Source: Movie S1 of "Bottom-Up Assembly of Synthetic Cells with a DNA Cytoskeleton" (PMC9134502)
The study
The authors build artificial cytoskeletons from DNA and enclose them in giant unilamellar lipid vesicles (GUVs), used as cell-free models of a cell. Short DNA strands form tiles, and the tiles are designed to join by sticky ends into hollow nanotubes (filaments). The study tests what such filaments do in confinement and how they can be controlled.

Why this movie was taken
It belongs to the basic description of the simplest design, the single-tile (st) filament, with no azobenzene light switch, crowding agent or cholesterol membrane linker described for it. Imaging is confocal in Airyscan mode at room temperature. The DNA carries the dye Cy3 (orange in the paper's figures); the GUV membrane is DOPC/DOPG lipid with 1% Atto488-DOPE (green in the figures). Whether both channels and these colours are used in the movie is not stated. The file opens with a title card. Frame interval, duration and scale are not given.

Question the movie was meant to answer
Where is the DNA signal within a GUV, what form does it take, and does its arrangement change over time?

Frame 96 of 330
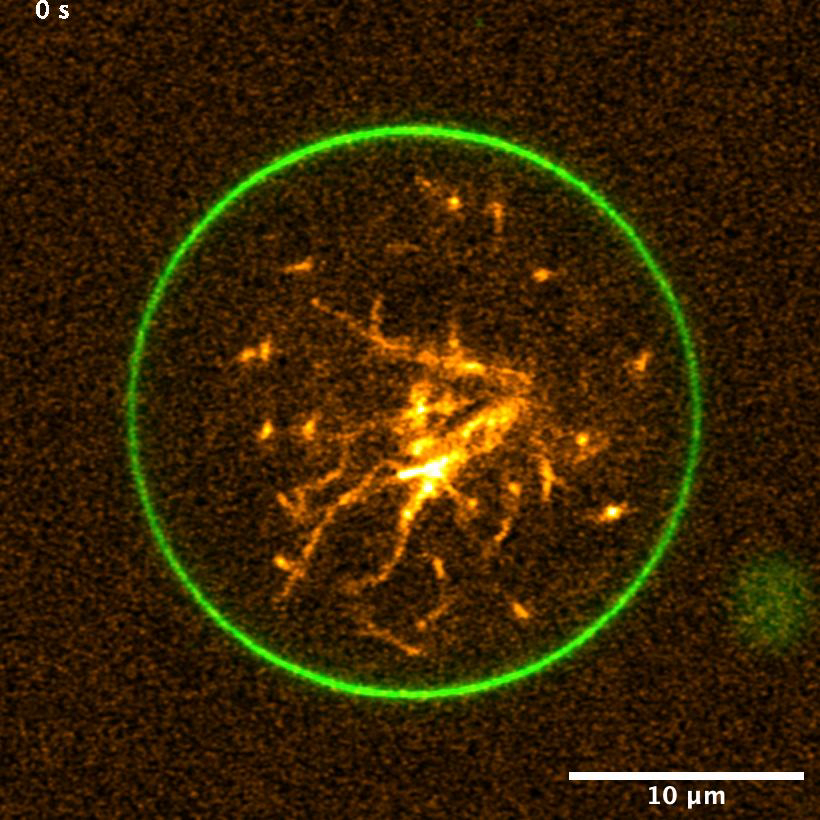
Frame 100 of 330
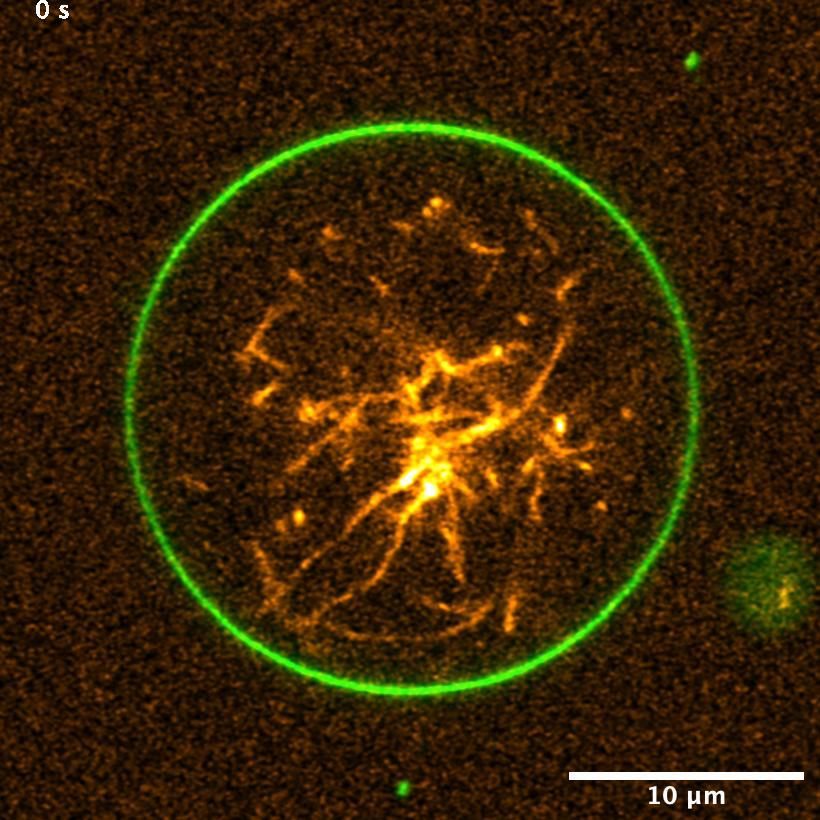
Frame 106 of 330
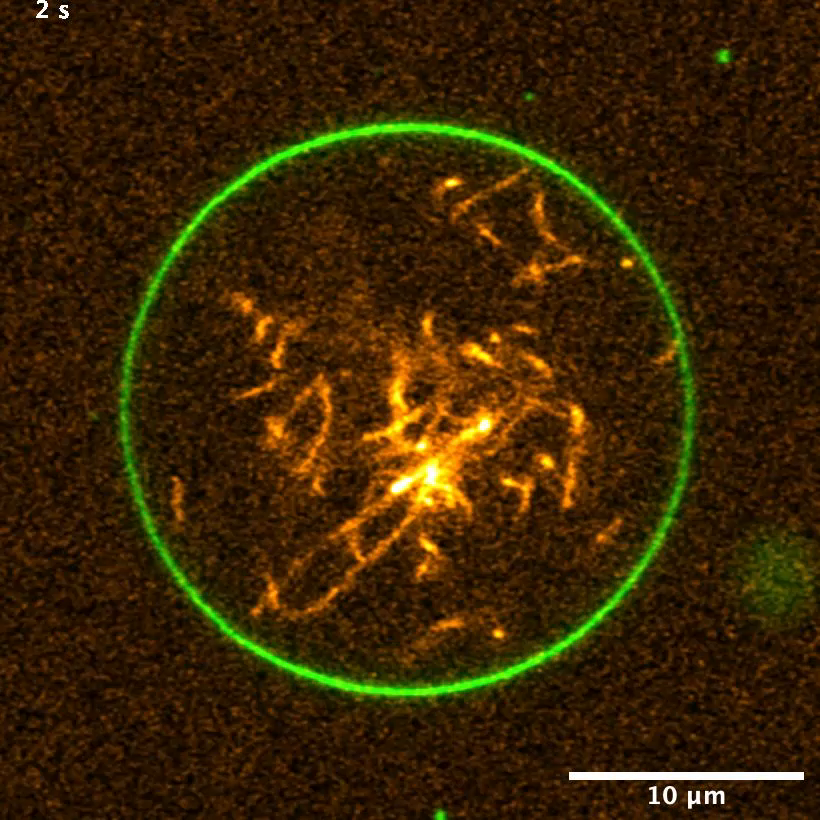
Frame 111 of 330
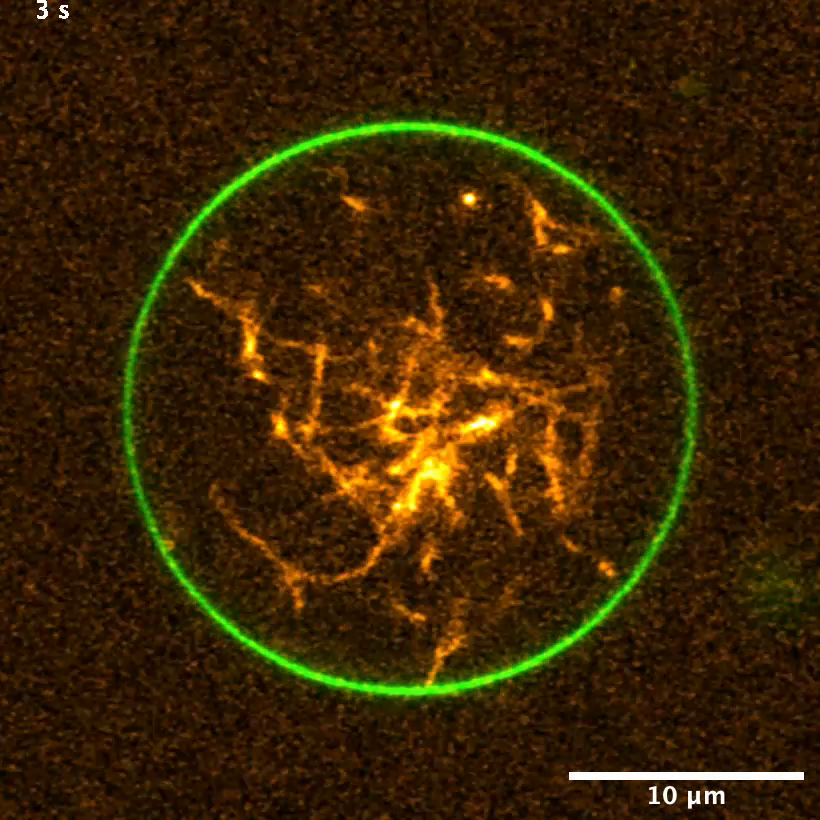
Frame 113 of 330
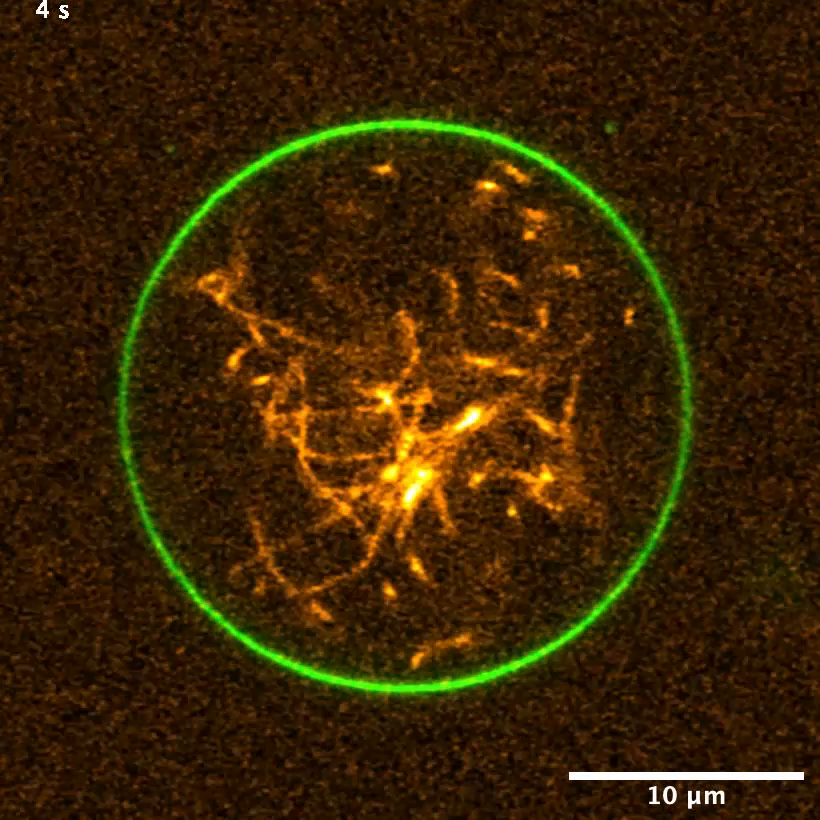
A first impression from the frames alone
Spot, small ring and many-armed cluster near the upper wall may be one long-lived satellite node. Seen: a bright spot or small cluster sits in nearly the same place in most sampled frames (for example 96, 101, 111, 118, 121, 125, 130, 134, 143, 155, 160, 163, 165), mostly within about 1 µm. It looks like a dot early, a curl or ring around 134–139, a many-armed cluster at 158–160 and the apex of an inverted V at 165. My notes treated these as separate transient objects. Established: a free sub-micrometre object in water would normally wander micrometres in 17 s. Inference: this is either an attached satellite junction linked to the hub mainly outside the section, or a filament or bundle running across the section and seen end-on. Either would be three-dimensional structure that the single plane hides.

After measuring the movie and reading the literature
A bright DNA spot lingers off the hub
In one lipid vesicle filled with DNA filaments, one bright DNA spot stayed in view and in the same area for 6 to 8 seconds, perhaps because it belongs to the surrounding filament mesh; attachment was not tested, and later shapes at that place cannot be shown to be the same object.

This rests on one spot in one vesicle. The test that would settle attachment, a fast z-stack, cannot be run on a single-plane movie.

The movie shows DNA filaments in a vesicle about 24 µm across, dense at a hub and sparse near the wall. The first reader asked whether several shapes below the upper membrane were one lasting node.

For the first part, one spot does last. After removing repeats and registering to the membrane, automatic linking holds it for 23 consecutive images, frames 106-132, about 6.3 s. Seeded tracking extends this to 30 of 30 images from 96, about 8.4 s, but that tracker could not make large jumps and a second blob lies close at 100-101. With one gap allowed it is the longest track outside the hub (30 points; next 14; longest of 300 order-shuffled movies 22), though at a looser threshold other tracks are as long. Strong blobs occupy this place in 52% of images, against at most 28% in other sectors; at a lower threshold the contrast shrinks to 63% against 53%. It wanders about 2.5 µm, more than reported.

For the second part, the single-object claim fails. From 132 dots, a ring, rods and a cluster share the region. At 165 the apex of the inverted V is a second spot, 2.4 µm from one at the old place.

Is it attached? The argument that a free object would wander off is weak: free walks with its step size are as compact in a third of simulations. Depth is a better argument: a free compact particle would probably have left the section (chance of staying 0.00008-0.04, up to 0.17 on generous assumptions), but this ignores that the spot was chosen because it stayed. Fixed clouds and voids suggest a mesh. Against attachment, an in-plane link above 3 SD is missing in 19 of 30 images, the spot does not move with the hub, and it moves opposite to vesicle drift. I favour a junction, bundle end or steep segment of the mesh at about 55%, inferred. An end-on filament or free clump remains open.

S7, the only comparable movie opened, has a lasting bright node, but it is the main one and leaves the plane; 2 s spacing prevents a test.

The paper calls the filaments homogeneously distributed and dynamic and discusses no nodes, though Figure S3 shows hubs with dots and S7 attributes tt clustering to Mg2+. Dynamic nanotube networks in vesicles are known (PMC12120994). What is left is a modest single-vesicle case: one off-hub spot persists for seconds, cause untested.

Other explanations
1. Filament or bundle crossing the section, seen end-on, as a stand-alone account (about 20%). For: stays in section whatever its z motion; briefly becomes a short rod (102, 107, 142). Brightness is equivocal: the dot equals 1.3-2.9 µm of in-plane filament over 11 hand-picked segments, a lower bound because of clipping. Against: a free micrometre filament should tumble in seconds (rough estimate from established physics).
2. Free compact aggregate or slow coil (about 15%). For: free walks with the same step size have as small a lateral spread in 33% of simulations, 75% if D is halved, so the first reader's lateral argument fails; the spot was chosen after the fact. Against: staying in section.
3. Different objects in turn at a busy place: about 10% for 96-131, about 60% for 96-167. For: track breaks at 105, two similar blobs at 100-101, several spots from 132. Against: unbroken 23-image track 106-132.
4. Tether to the membrane: not supported; depth varies by 2.3 µm and this design has no linker. No dedicated test was run.
5. Drift, repeats or focus artefact: fitted radius constant to about 0.1%; repeats removed.

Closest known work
Nearest: PMC12120994 (opened at passages): five-strand DNA nanotubes in GUVs and droplets form dynamic networks and rings; isothermal assembly in Mg2+ gives clustered, kinetically trapped aggregates. Same: moving nanotube networks in vesicles. Left as new: only that one off-hub spot in one vesicle persists in section for 6-8 s; no single-node dwell was found in the passages read.
PMC9359917 (opened at passages): constantly remodelling filament meshworks in droplets; no node tracking found.
PMC8196065 (opened at passages): nanotubes entangle, bundle and form rings in droplets; the authors note that their epifluorescence images project a three-dimensional structure. No node dwell found.
PMC10415745 (opened at passages): review; no such node in the passages read.
PMC8478941 (abstract only): crosslinked actin asters and rings in GUVs; different filament.

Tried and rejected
Lateral confinement as proof of attachment: rejected. Co-motion with the hub: absent; anticorrelation with vesicle drift unexplained. Dot-to-line brightness to separate a node from an end-on filament: indecisive because of clipping and 2.3-fold line variation. In-plane link test: intermittent; three of four control arms scored 10-12 SD but the fourth (frame 153) 3.0, so it misses some real links. Order-shuffled null: passed at one setting, but the rank changes at a looser threshold. Sector occupancy: clear at 16 SD, weak at 12 SD. Literature searches aimed at node tracking found nothing close.

